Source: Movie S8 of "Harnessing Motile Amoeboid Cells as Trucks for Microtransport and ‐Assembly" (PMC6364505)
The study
The authors mix Dictyostelium discoideum amoebae with microscopic particles and film how cells and particles behave, with or without a source of the chemoattractant cAMP.

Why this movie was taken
It tests a closed microfluidic chamber. Wild-type AX2 cells, starved for about 3 h, were injected with 4.5 µm polystyrene beads into a PDMS channel with narrow dead-end side branches, in phosphate buffer containing 10 µM caged cAMP. A focused 366 nm laser spot in a side branch releases cAMP locally; its exact position is not marked. No external flow is applied. Single greyscale panel, 20x, no fluorescent marker described. The main channel runs along the bottom and the side channel extends upward. Stated interval 30 s per image, though this does not clearly match the file's frame count; the printed clock (hh:mm) runs from 00:00 to 04:38. Scale bar 100 µm.

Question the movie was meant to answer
How do the cells and beads in the main and side channels move and become distributed over time while cAMP is released in the side branch?

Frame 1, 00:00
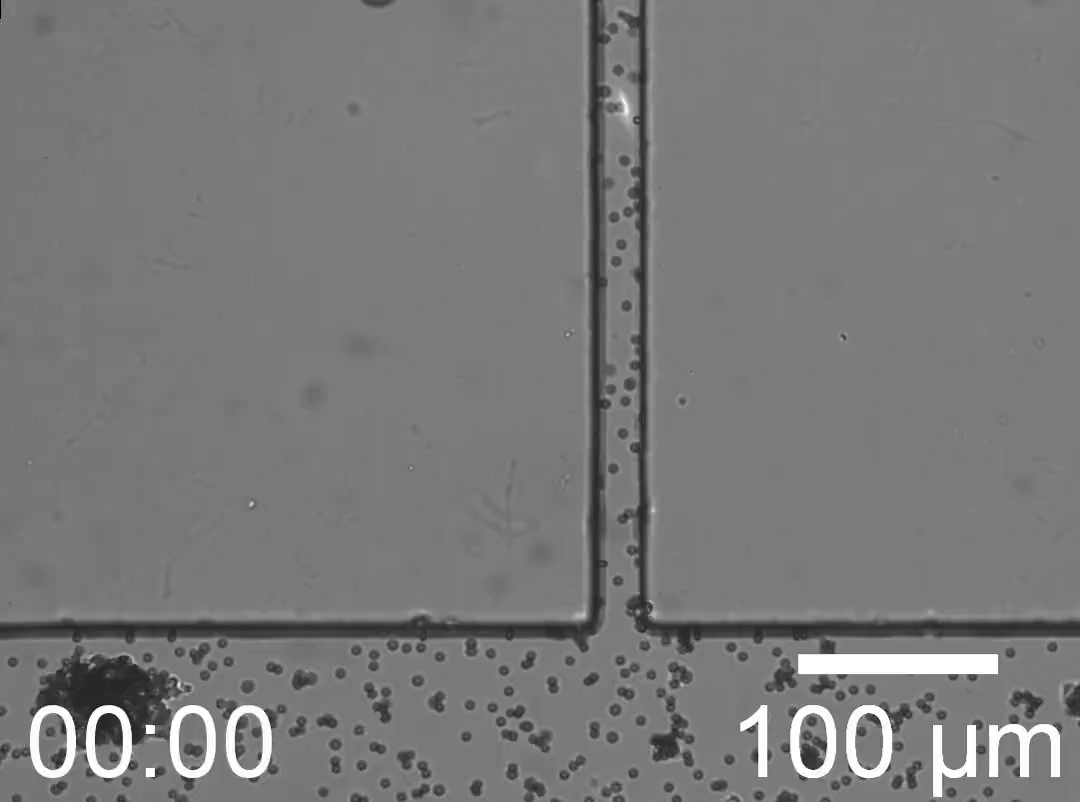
The system pairs starved Dictyostelium amoebae, which crawl by extending actin-driven pseudopods, with 4.5 µm beads that cannot propel themselves. Dictyostelium adheres to many surfaces largely non-specifically, without focal adhesions, although this grip weakens about tenfold over the first 6 h of development (PMC4172474). A crawling cell can therefore pick up a bead and drag it along. Starvation switches on the aggregation programme: by a few hours cells make cAMP receptors (cAR1), steer up cAMP gradients, and begin relaying the signal by secreting cAMP themselves, while their phosphodiesterase degrades it. About 3 h is early in that programme, so responsiveness may still be rising. Here, uncaging should make the side branch a cAMP source; with no imposed flow, cAMP should spread mainly by diffusion, and the test is whether cells bring beads toward it.

Single beads and small clumps are scattered through the main channel, and separate beads already line the roughly 25 µm wide branch, so later bead presence there is not by itself evidence of transport. A small bright streak already lies about 260 µm inside the branch; it may be the laser spot, but a cell or device feature is possible. Cells are hard to tell apart without a label, but the irregular clumps, including one mass about 65 µm across, probably contain cells with bound beads, though beads sticking to each other could also contribute. One frame cannot show movement or a gradient response.

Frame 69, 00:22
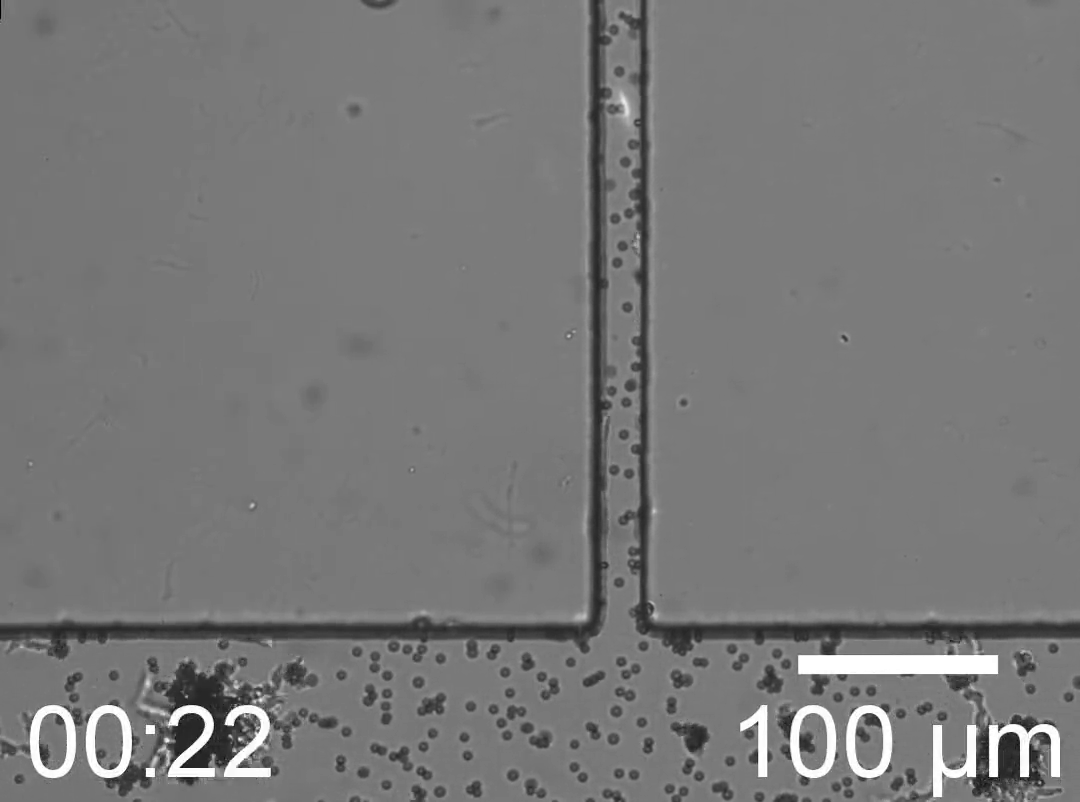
The amoebae are now crawling and reorganising beads, and the separate single beads that stay put around them argue against bulk flow. Within about 4 minutes the large mass sprouts elongated cells at its rim, confirming that it contains cells as well as beads. It then shifts to the edge of view, leaving smaller clumps that cells pull about, and by 00:22 a compact mass, probably the same one, is back nearer the branch. Farther along the main channel another cell-bead cluster has arrived, with cells strung out beside it.

Such elongated, partly end-to-end cells suggest polarised, aggregation-competent amoebae, probably already relaying cAMP to one another; that local signalling could compete with the uncaged source.

A few slender cells seem to enter the branch and move inward along its walls, roughly 10 µm per minute, a normal crawling speed. Chemotaxis fits, but so does chance exploration with wall guidance. Most branch beads hardly move, so cell entry has not yet become appreciable bead delivery.

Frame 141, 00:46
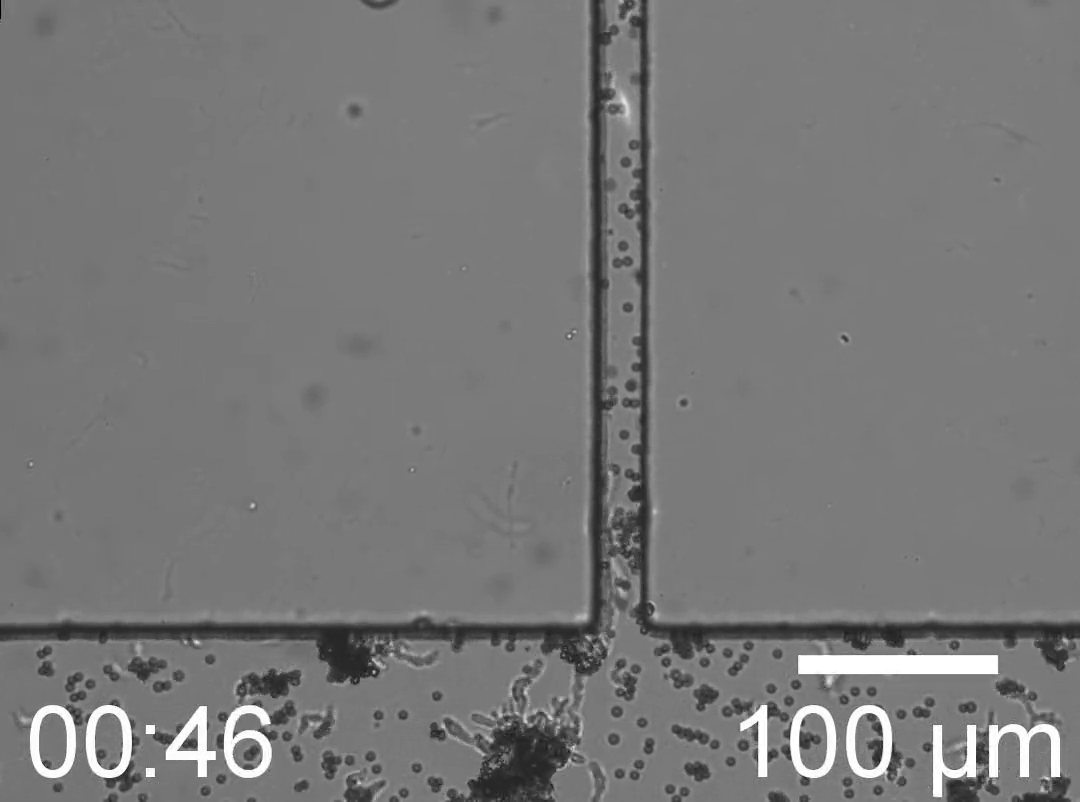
The amoebae are now hauling their bead load toward the branch as coordinated groups. The large cell-bead mass travels about 150 µm along the main channel to just below the mouth, averaging roughly 6 µm per minute. Its cells pull in different directions, and about 00:36 it tears in two. The leading part goes on, with elongated cells fanning out mainly from its forward side, some joined end to end, and by 00:46 this file reaches the mouth. The part left behind turns toward the wall and lodges there. Single beads become sparser where the masses have passed, probably because they are being picked up.

Deep in the branch, a lone cell shows such pickup directly: it takes single beads along, passes the 260 µm bright feature at about 00:33 and continues beyond 300 µm, so nothing holds it there yet. From about 00:38 more cells enter, and by 00:46 they have packed beads roughly 30–70 µm inside. This is the first clear bead accumulation there, though some beads may be gathered locally. Untouched beads stay put, so bulk flow is unlikely.

The mouthward advance fits chemotaxis, probably with leading cells following uncaged cAMP and those behind following relayed cAMP, but self-organised streaming could produce similar files.

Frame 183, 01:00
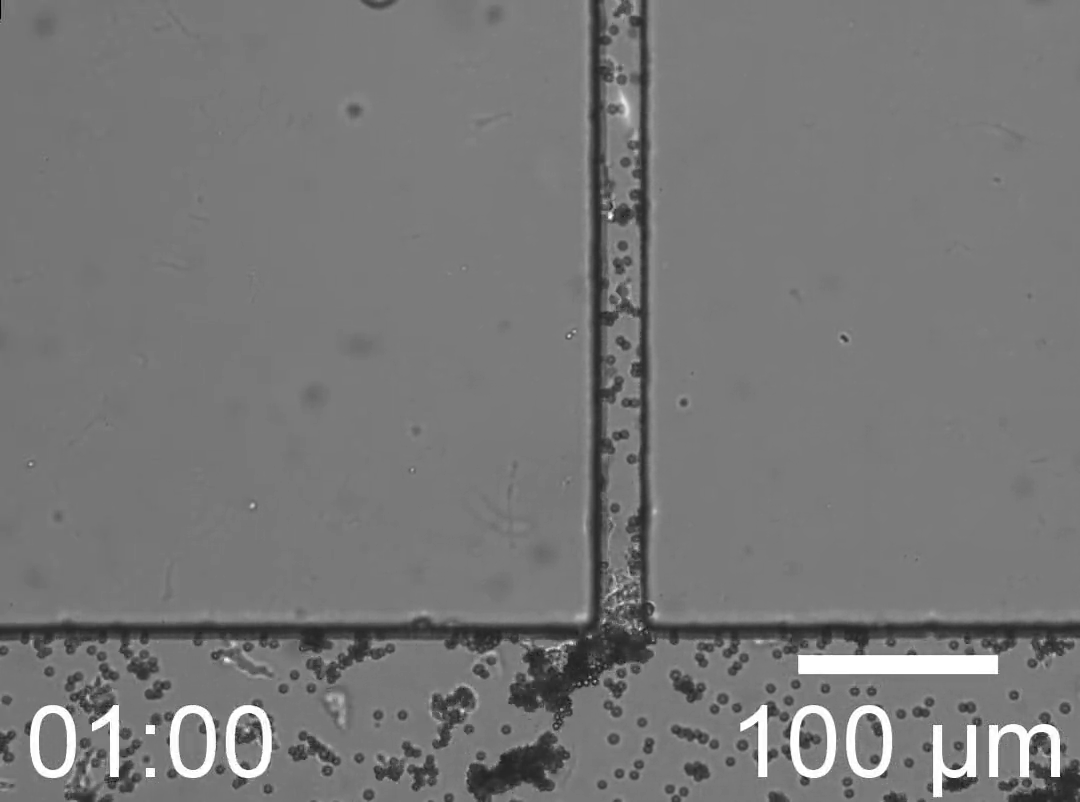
The amoebae now converge on the mouth as one dense group, leading with cell bodies and trailing their bead load. By about 00:51 the large mass stretches toward the opening, and by 00:53 it splits: its cells take some beads forward, while a roughly 50 µm bead clump, with few visible cells, stays almost still behind. Probably the pull broke weak bead contacts, so cargo can be lost as well as gained. The wall mass slides along to rejoin by 00:55–00:58, and at 01:00 cells fill the first 30–40 µm of the branch with most of their beads still just outside. Rear-held beads fit adhesion at the trailing end of polarised cells.

The accumulation noted inside at 00:46 was transient: part of it travels deeper as a small clump, about 160 µm at 11 µm per minute, a crawling pace, while neighbouring beads largely stay. Farther in, another lone bead-carrying cell moves just past the 260 µm bright feature, stops near 280 µm by about 00:50 and stays there to 01:00. This first arrest, where an earlier cell had passed through, hints that a local signal now holds cells there, though one cell is little evidence. Directed transport favours a cAMP source in the branch, though confinement also limits direction.

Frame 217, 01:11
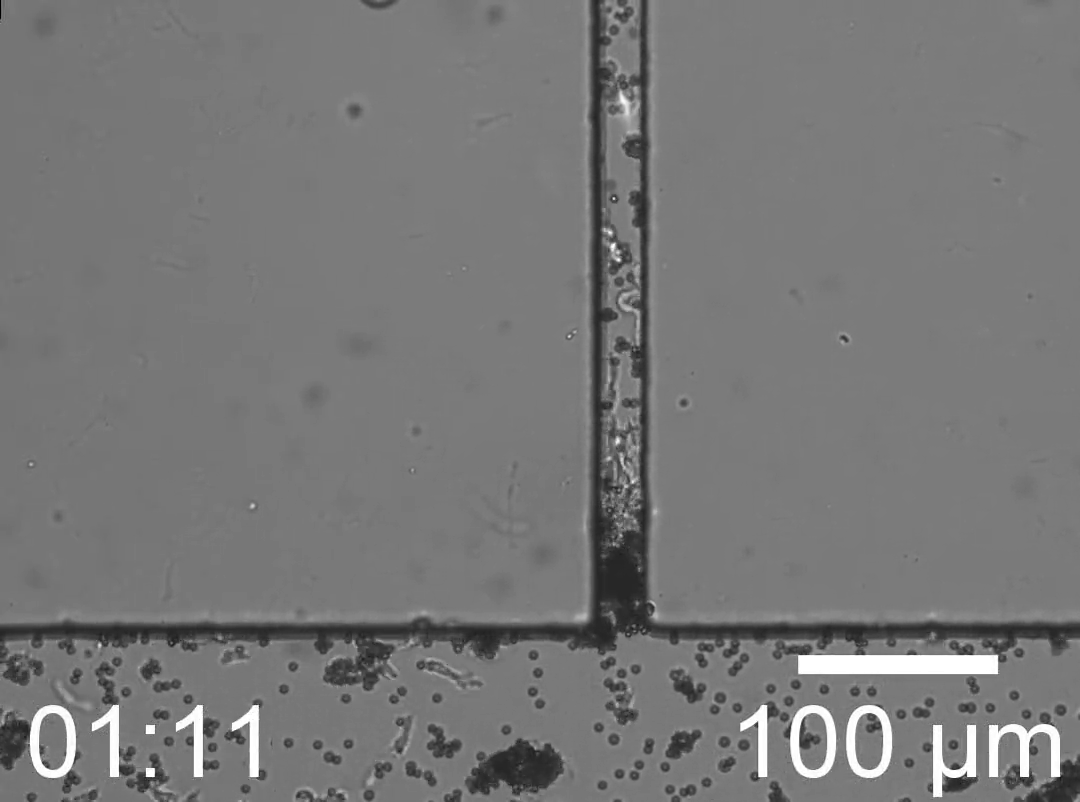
The amoebae now haul their main bead load into the branch, making this the first bulk delivery. At 01:03 the mass still hangs about 25–30 µm below the mouth; by 01:06 it is partly inside, and by 01:11 it packs the first 45 µm or so across the full width. It advances at about 4–5 µm per minute, slower than unburdened crawling, probably because load and wall friction resist the cells' traction. Elongated cells crowd the next 50–60 µm ahead, strengthening the rear-cargo interpretation: cells pull from in front, probably through membrane adhesion and cell–cell contacts. A trail of beads remains below the mouth, so transport is still lossy.

Deep inside, cells close on one spot from both sides. A bead-carrying cell reappears from the deeper end at about 01:01, crawls back toward the mouth at roughly 7 µm per minute, and halts near 280 µm by 01:06, while cells from the mouth side gather near 260–275 µm. Neither wall guidance nor an inward current explains such opposed arrivals, so a local attractant there fits best, either uncaged cAMP or cAMP relayed by the cells already present.

The bead clump abandoned earlier stays put. Nearer the wall, elongated cells lead another bead-bearing group slowly toward the mouth, so recruitment continues.

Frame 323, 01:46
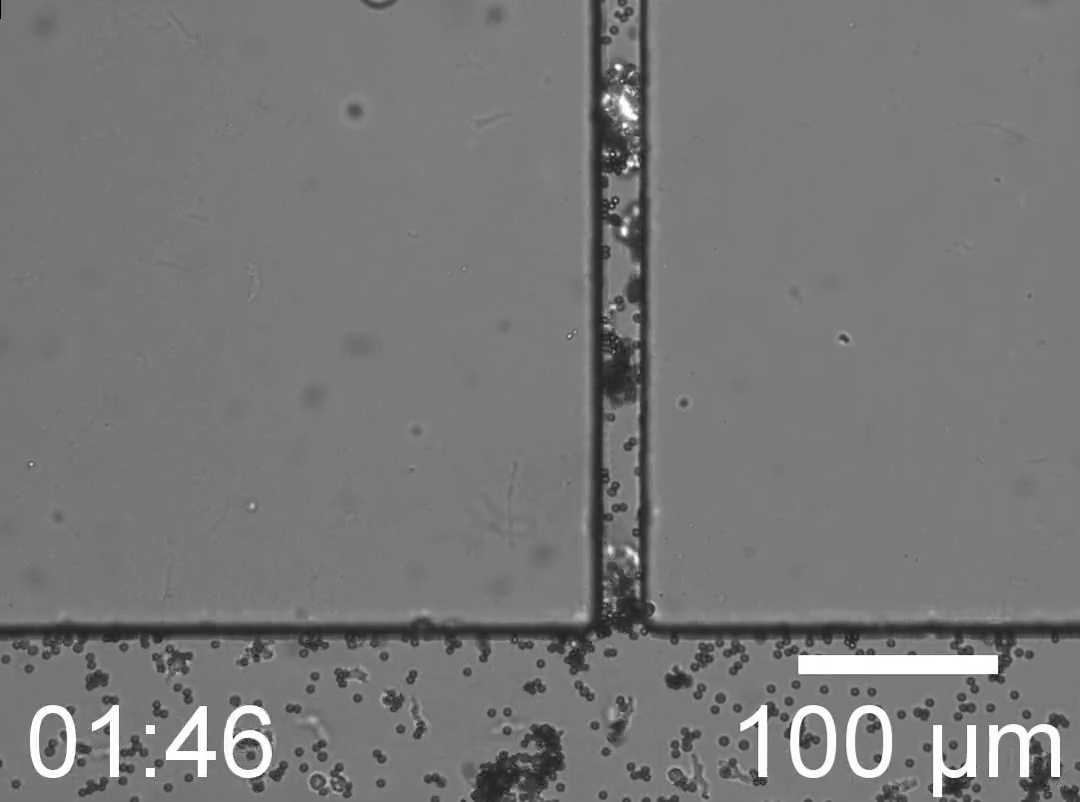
The cells have now carried beads deep into the branch in successive convoys. The packed mass splits by 01:17: a leading group, cells in front and beads behind, moves inward at about 7 µm per minute, while a second detaches more slowly and follows. The leading group is faster here than while entering, so wall friction is a less likely cause of its earlier slowness; squeezing through the mouth with a larger load fits better.

By about 01:40 the leading group stops roughly 230–280 µm inside, where cells from both sides had already gathered by 01:11. It gathers there though the branch continues, and beads just beyond stay separate, which suggests a local cAMP maximum, perhaps the uncaging spot, although relay from the gathered cells could also hold them.

The second bead clump stalls about 125 µm inside from 01:35, probably because most of its pulling cells moved on. The cell-bead group recruited along the wall slips into the mouth by about 01:18 and then lingers in the first 30 µm; cells bring yet another small load to the mouth's corner around 01:36–01:41, where it too stalls. Recruitment therefore continues, but later loads get in only a short way, probably with fewer cells pulling.

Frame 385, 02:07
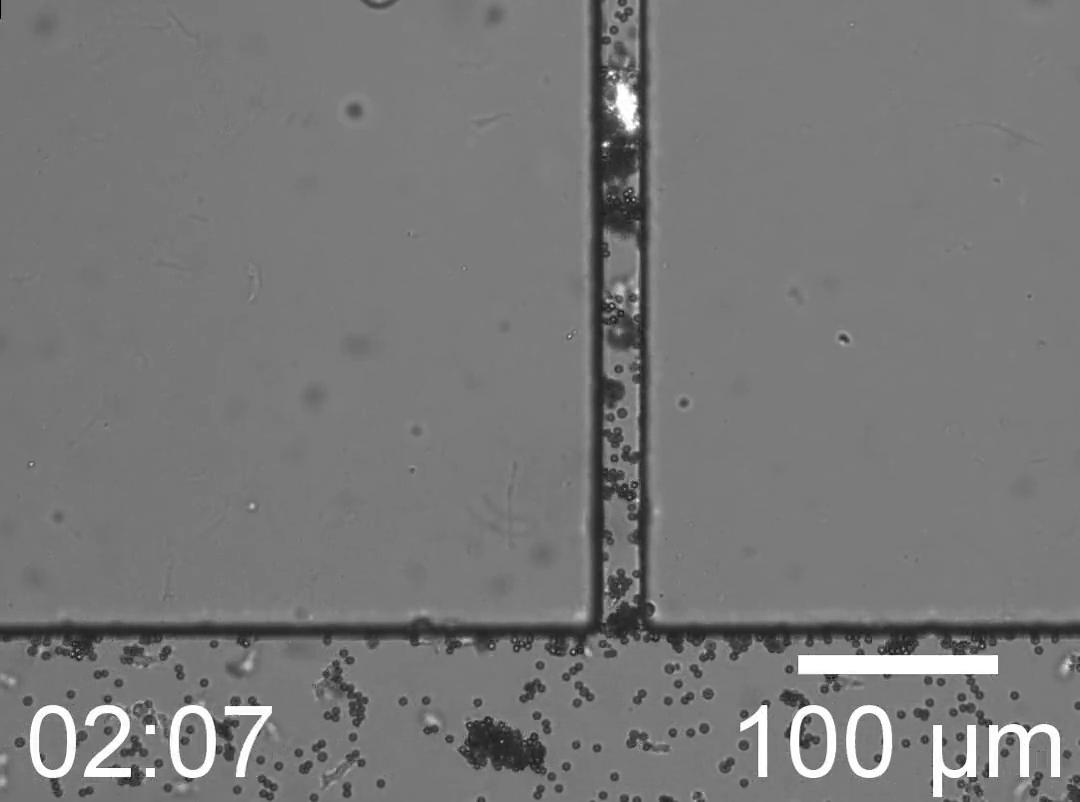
The cells extend the bead delivery by restarting a stalled load. The second clump waits near 125 µm until about 01:49, when bright cells touch its rear. By 01:53 it breaks up, and one batch is carried inward at roughly 10 µm per minute, close to free crawling speed, reaching the trailing beads of the leading group about 205 µm inside by 02:00. From about 02:01 cells pull out a second batch more slowly, to about 150–170 µm by 02:07, while a small remnant stays near 120 µm. Newly arriving cells probably supplied the traction, and smaller batches are easier to move, which supports the idea that a shortage of pulling cells for the load caused the stall.

The mouth group's cells move on but drop many beads along the first 100 µm, so a load outlasts its carriers. The gathered cells still hold at about 260 µm, now a denser, brighter aggregate with beads packed on its mouthward side. This fits a persistent cAMP maximum plus cell–cell adhesion, though laser light could add to the brightness.

In the main channel, mostly scattered cells regroup beads locally. The abandoned clump compacts but hardly travels, so recruitment appears to be slowing.

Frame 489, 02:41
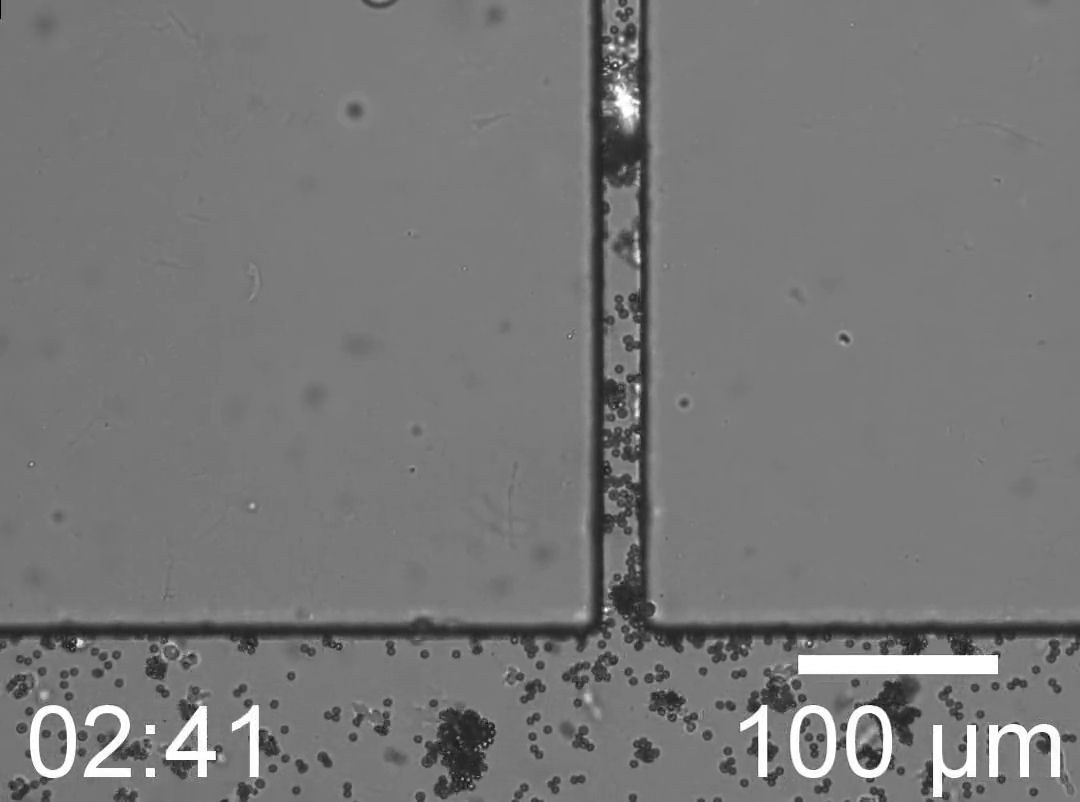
The cells are consolidating their delivery: separate loads merge into one bead plug behind the aggregate. At 02:07 a cell-led group lies about 150–170 µm inside. It climbs at roughly 3 µm per minute, meets the bead clump near 210 µm by about 02:24, and the merged load then closes up against the aggregate by 02:36–02:41, leaving a stretch behind it largely cleared of beads. The stationary cells stay near 260 µm. A fixed gathering point that keeps drawing in later arrivals strengthens the case for a persistent cAMP maximum, though relay from the aggregate could still sustain it. More beads and cell material now also lie just beyond the aggregate, possibly cells regrouping around both sides of it.

Not every cell follows: from about 02:32 a small cell-bead group comes away from the plug's rear and backs off roughly 20 µm, to about 195 µm by 02:41. Its cells may be failing to read a steady gradient behind the plug, or wandering.

Recruitment continues weakly. Near 02:36 slender cells stretch toward the mouth with a small bead clump at their rear, yet the mouth clump advances only about 10 µm. The abandoned clump repeatedly changes shape and drifts slightly away, so its cells are active but probably not pulling together toward the source.

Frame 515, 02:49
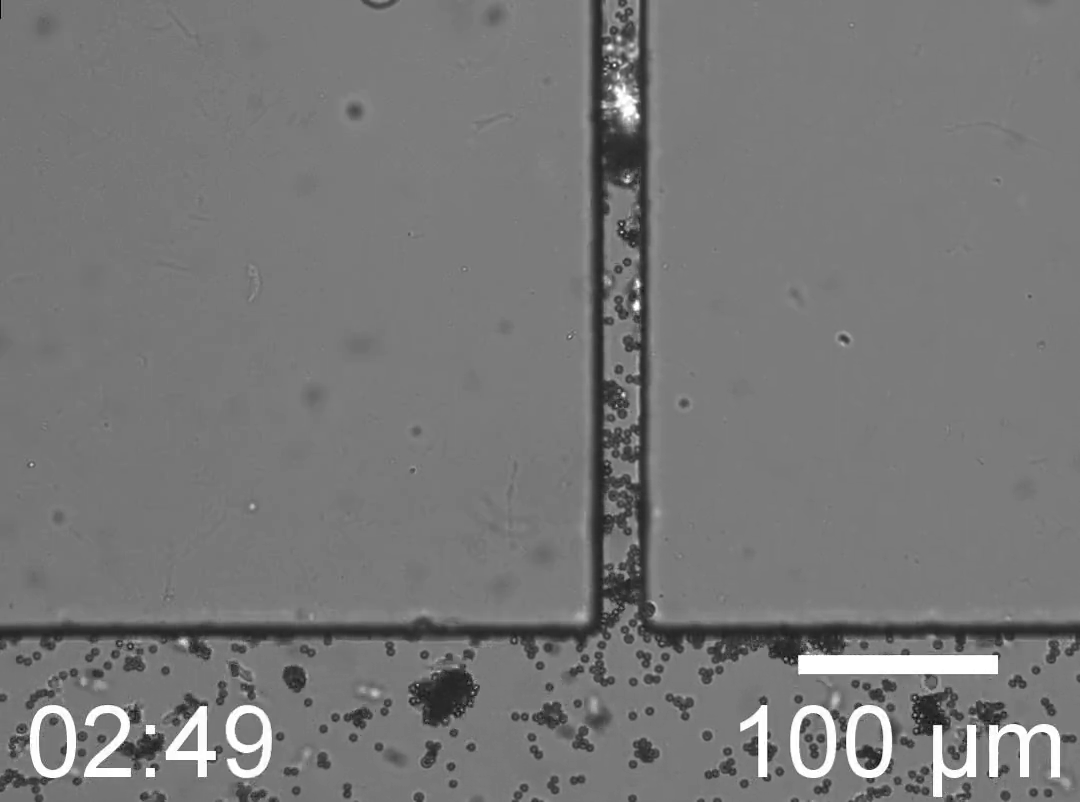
The cells now hold their position at the source while traffic into the branch thins to a few lightly loaded crawlers. The aggregate stays near 260 µm, its bead plug tight behind it, as expected if cAMP remains highest there. Along one wall, slender bright cells move from roughly 115 to 165 µm inside at about 6 µm per minute, leaving most beads they pass in place. Directed crawling therefore persists, but contact alone does not ensure pickup. The small cell-bead group that had backed away from the plug stops retreating near 190 µm at about 02:44 and turns inward again, gaining about 10 µm, so an inward cue still reaches it.

At the mouth, an elongated cell appears at the clump's front around 02:44, but the clump loosens across the branch rather than travelling, probably because traction is too weak or bead contacts give way.

In the main channel, cells pull the abandoned clump about 28 µm toward the wall, mostly after 02:46, and it rounds up by 02:49. Another group also reaches the wall. Neither gets much nearer the mouth, so local cell signalling or wall contact probably guides them more than the uncaged source.

